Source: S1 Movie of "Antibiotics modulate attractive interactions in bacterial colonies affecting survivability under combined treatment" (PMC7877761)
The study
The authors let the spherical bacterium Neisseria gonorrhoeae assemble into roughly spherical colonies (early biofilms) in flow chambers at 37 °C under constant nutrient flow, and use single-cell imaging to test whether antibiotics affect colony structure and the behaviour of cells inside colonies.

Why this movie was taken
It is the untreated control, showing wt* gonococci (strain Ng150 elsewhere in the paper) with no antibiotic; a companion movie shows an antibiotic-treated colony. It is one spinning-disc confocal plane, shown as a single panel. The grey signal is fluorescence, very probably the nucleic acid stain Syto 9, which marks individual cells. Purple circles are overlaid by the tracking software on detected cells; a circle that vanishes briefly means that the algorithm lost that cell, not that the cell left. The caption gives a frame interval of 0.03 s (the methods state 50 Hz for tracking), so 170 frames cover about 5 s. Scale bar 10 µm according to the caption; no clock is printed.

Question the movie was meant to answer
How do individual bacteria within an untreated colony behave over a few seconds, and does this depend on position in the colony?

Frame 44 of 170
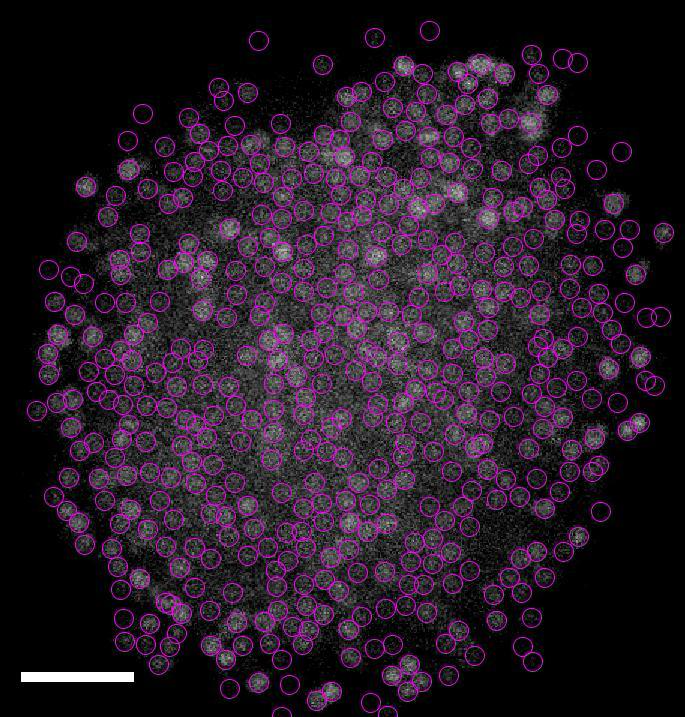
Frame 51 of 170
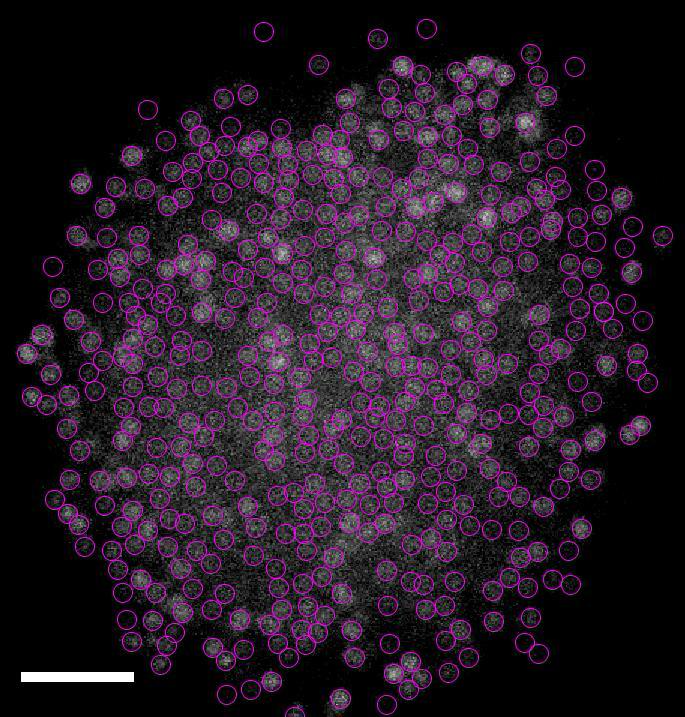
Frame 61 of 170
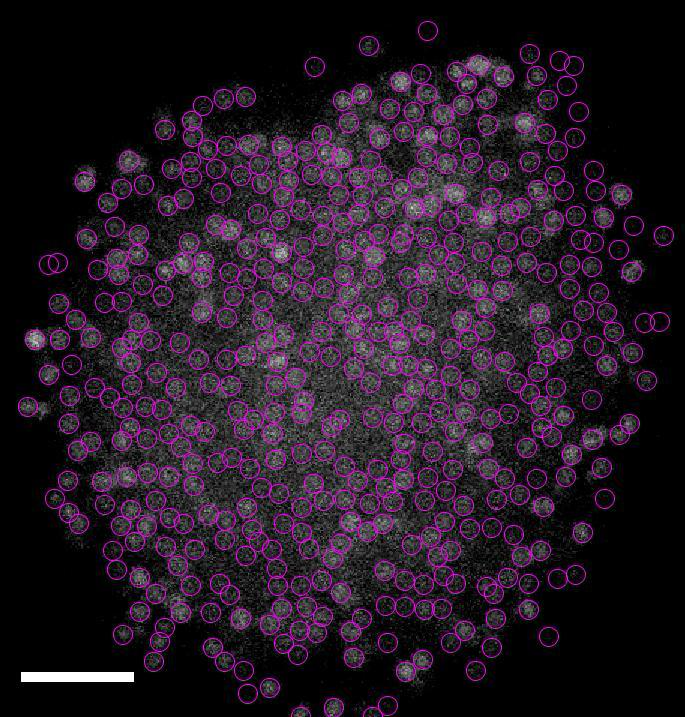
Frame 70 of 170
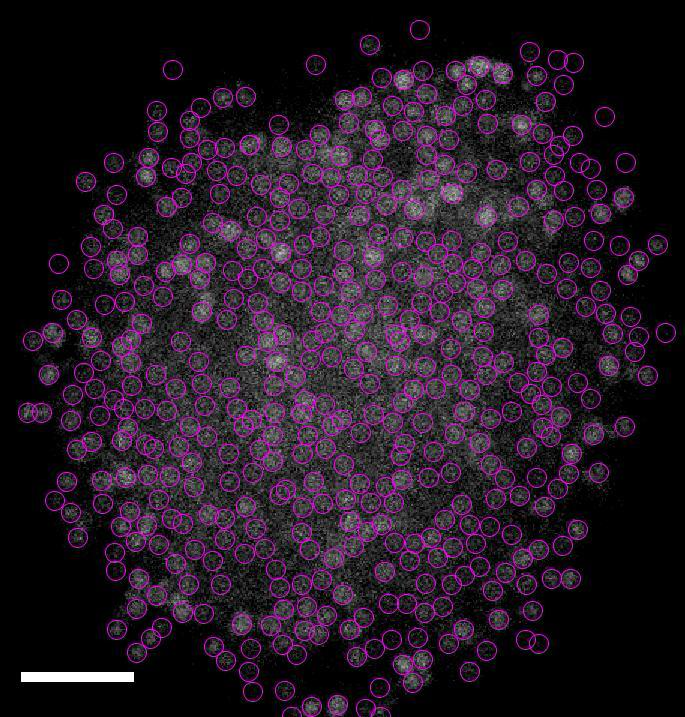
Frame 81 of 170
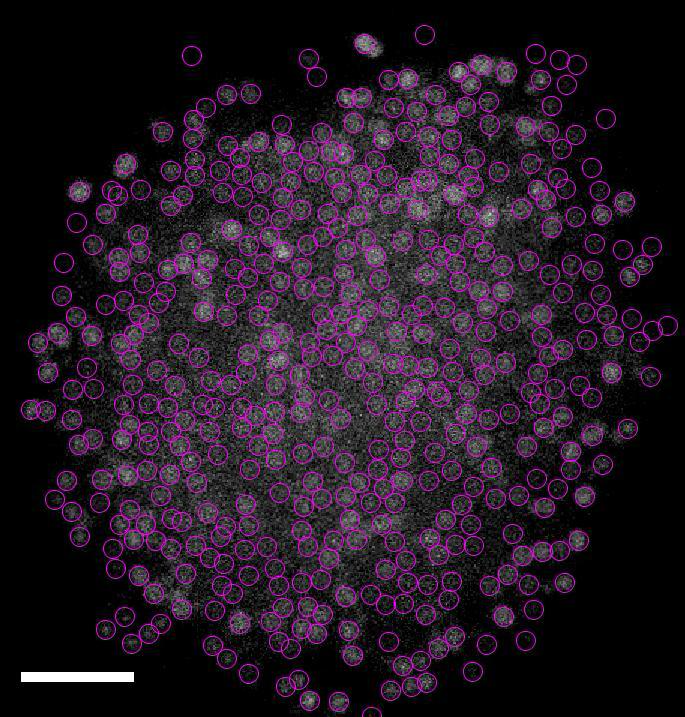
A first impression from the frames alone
One rim site extends outward in steps separated by holds, rather than wandering around a fixed position. The notes treat the jump (44-51), the swing (51-61) and the string (123-170) separately, but the contact sheets put them at the same edge site. The outer cell moves out at about frames 46-58, roughly holds until about 114-116, moves out again by 126-131, swings sideways, and is further out again at 160-164. By the scale bar the net advance is roughly 3-4 µm, while most other rim cells wander back and forth and the deep cells stay put. Inference: a locally weakened spot may yield by successive bond failures, each step checked by remaining pili (slip and catch), as a possible early stage of shedding. Pili are unlabelled, and the outer cell's identity across the out-of-plane fades is not proven.

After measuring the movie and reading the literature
One loose cell pair jerks outward, mostly once
At one spot on the edge of a gonorrhoea-bacteria colony, a pair of neighbouring cells jerked outward twice in five seconds; the inner cell fell fully back after the first jerk and the outer cell about a third to a half of the way, the inner cell kept only its second jerk, and other edge cells made similar jumps inward as well as outward.

At the left edge of this untreated gonococcal colony, two neighbouring bacteria jerk outward twice. They are the same two cells: the inner one is followed in 166 of 170 frames, the outer one in 137 of the first 138, and the fluorescence moves with the circles. The interior is nearly still, so stage drift is not responsible.

The test that the steady-advance claim needs is several kept outward steps. It came out against it: 0 of 77 rim tracks in this movie and 1 of 54 in the azithromycin movie show two. At this site, by the printed bar, the first jump (frames 46-53) carried the outer cell 1.9 um and the inner one 1.5 um outward. By frame 60 the inner cell had returned completely and the outer one had lost half its gain; the automatic score for the outer cell is a borderline 0.65 kept. It then held at a radius already touched at frame 17. The second jump (frames 121-131; 1.9 and 1.4 um) was kept by the inner cell to the end; the outer one was tracked to frame 138 and followed by eye after that. Net radial gain is about 2.5-2.8 um. The bar probably overstates distance by a factor of about 1.7.

Is the site special? It ranks first and second of 85 rim tracks for net outward movement. But among 77 rim tracks, jumps over 1 um include 6 kept and 3 recoiled outward, 3 kept and 2 recoiled inward, and 8 censored, and the rim on average goes nowhere. The outer cell's jumps exceed a fitted random walk, its net advance does not clearly do so, and the dwell test is negative; the site was picked by eye. Heavy-tailed motion is not confined to the rim.

The best explanation is ordinary intermittent tug-of-war at a loosely bound rim. The paper reports greater motility at the edge and rupture of pilus bonds under load, and lower edge motility in the pilTWB2 strain. Earlier work attributes surface motility to fluctuating, shorter-lived attachments.

What is seen is motion. Bond failure, catching, flow drag, elastic release and shedding are untested: pili are unlabelled, flow direction is unknown and nothing detaches. Jump speeds look faster than the 1-2 um/s retraction in the literature, but scale and timing are uncertain.

I found no report of one rim site stepping outward in the passages read. It is one new instance of a known kind of motion; volumetric imaging, labelled pili and controlled flow would be needed for the mechanism.

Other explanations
1. Successive bond failures with slip and catch, an early stage of shedding (first reader). Needs several kept outward steps and eventual loss. For: kept jump 2; jump 1 of the outer cell is borderline kept (0.65). Against: the inner cell's jump 1 is fully undone, 0 of 77 S1 rim tracks pass the two-step test (244's second jump is censored), no detachment is seen, and the dwell test is negative. About 12%.
2. Different cells tipping into the plane. Against: near-complete track of the inner partner. Under 5% as the whole cause; tilting does affect brightness and projected position.
3. Flow drag. Direction unknown; left-side rim cells have mean dx -0.29, dy -0.41 um (n=30), all rim cells about zero. Could contribute; about 10%.
4. Elastic recoil faster than motor pulling. Jump speeds of 5-9 um/s by bar and 0.03 s, about 3-5 if the bar overstates, against 1-2 um/s retraction (abstract of PMC3691265). Scale and timing are uncertain, so untested; it can coexist with the best explanation or with rival 1.
5. Tracker or drift artefact. Against: fluorescence moves with the circles, interior nearly still. Under 3%.

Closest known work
PMC6224386 (opened, passages), nearest: gonococcal microcolony cells near the surface are much more motile, attributed to pilus-number fluctuation and shorter attachment there; averaged motion, no single-site steps in the passages read.
PMC7877761 (source, opened, passages): same movie; averaged edge D and bond-rupture tug-of-war, no single-site steps.
PMC8132470 (opened, passages): model with force-dependent pilus detachment and greater boundary motility and force fluctuation; simulation.
PMC3691265 (abstract only): retraction at 1 and 2 um/s, used for comparison.
PMC8445170 (abstract only): induced meningococcal microcolony dispersal; a different process.
Left as new: one time-resolved instance of a coupled pair jumping, recoiling and jumping again.

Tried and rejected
Stage drift and rotation: too small. Duplicated frames: none seen. Cell replacement: not supported up to frame 138. Two-step ratchet as a general rim behaviour: 0 of 77 in S1, 1 of 54 in S2. Heavy tails as a rim signature: rejected, equally heavy at intermediate radii.
Corrected: tracks 470 and 680 were called kept outward jumps in my first draft; by the test 470's jump first recoiled (0.36 kept) and 680's is censored. Track 6 moves inward by 3 um but mostly slowly and is not one of the counted jumps. Tracks 303, 445, 459, 76 are large movers, mainly tangential or back-and-forth.
Scale by the printed bar: doubtful. Linking used a fixed gate and long-track filter, so fast or dim cells are under-counted; 8 of 22 events in S1 are censored.

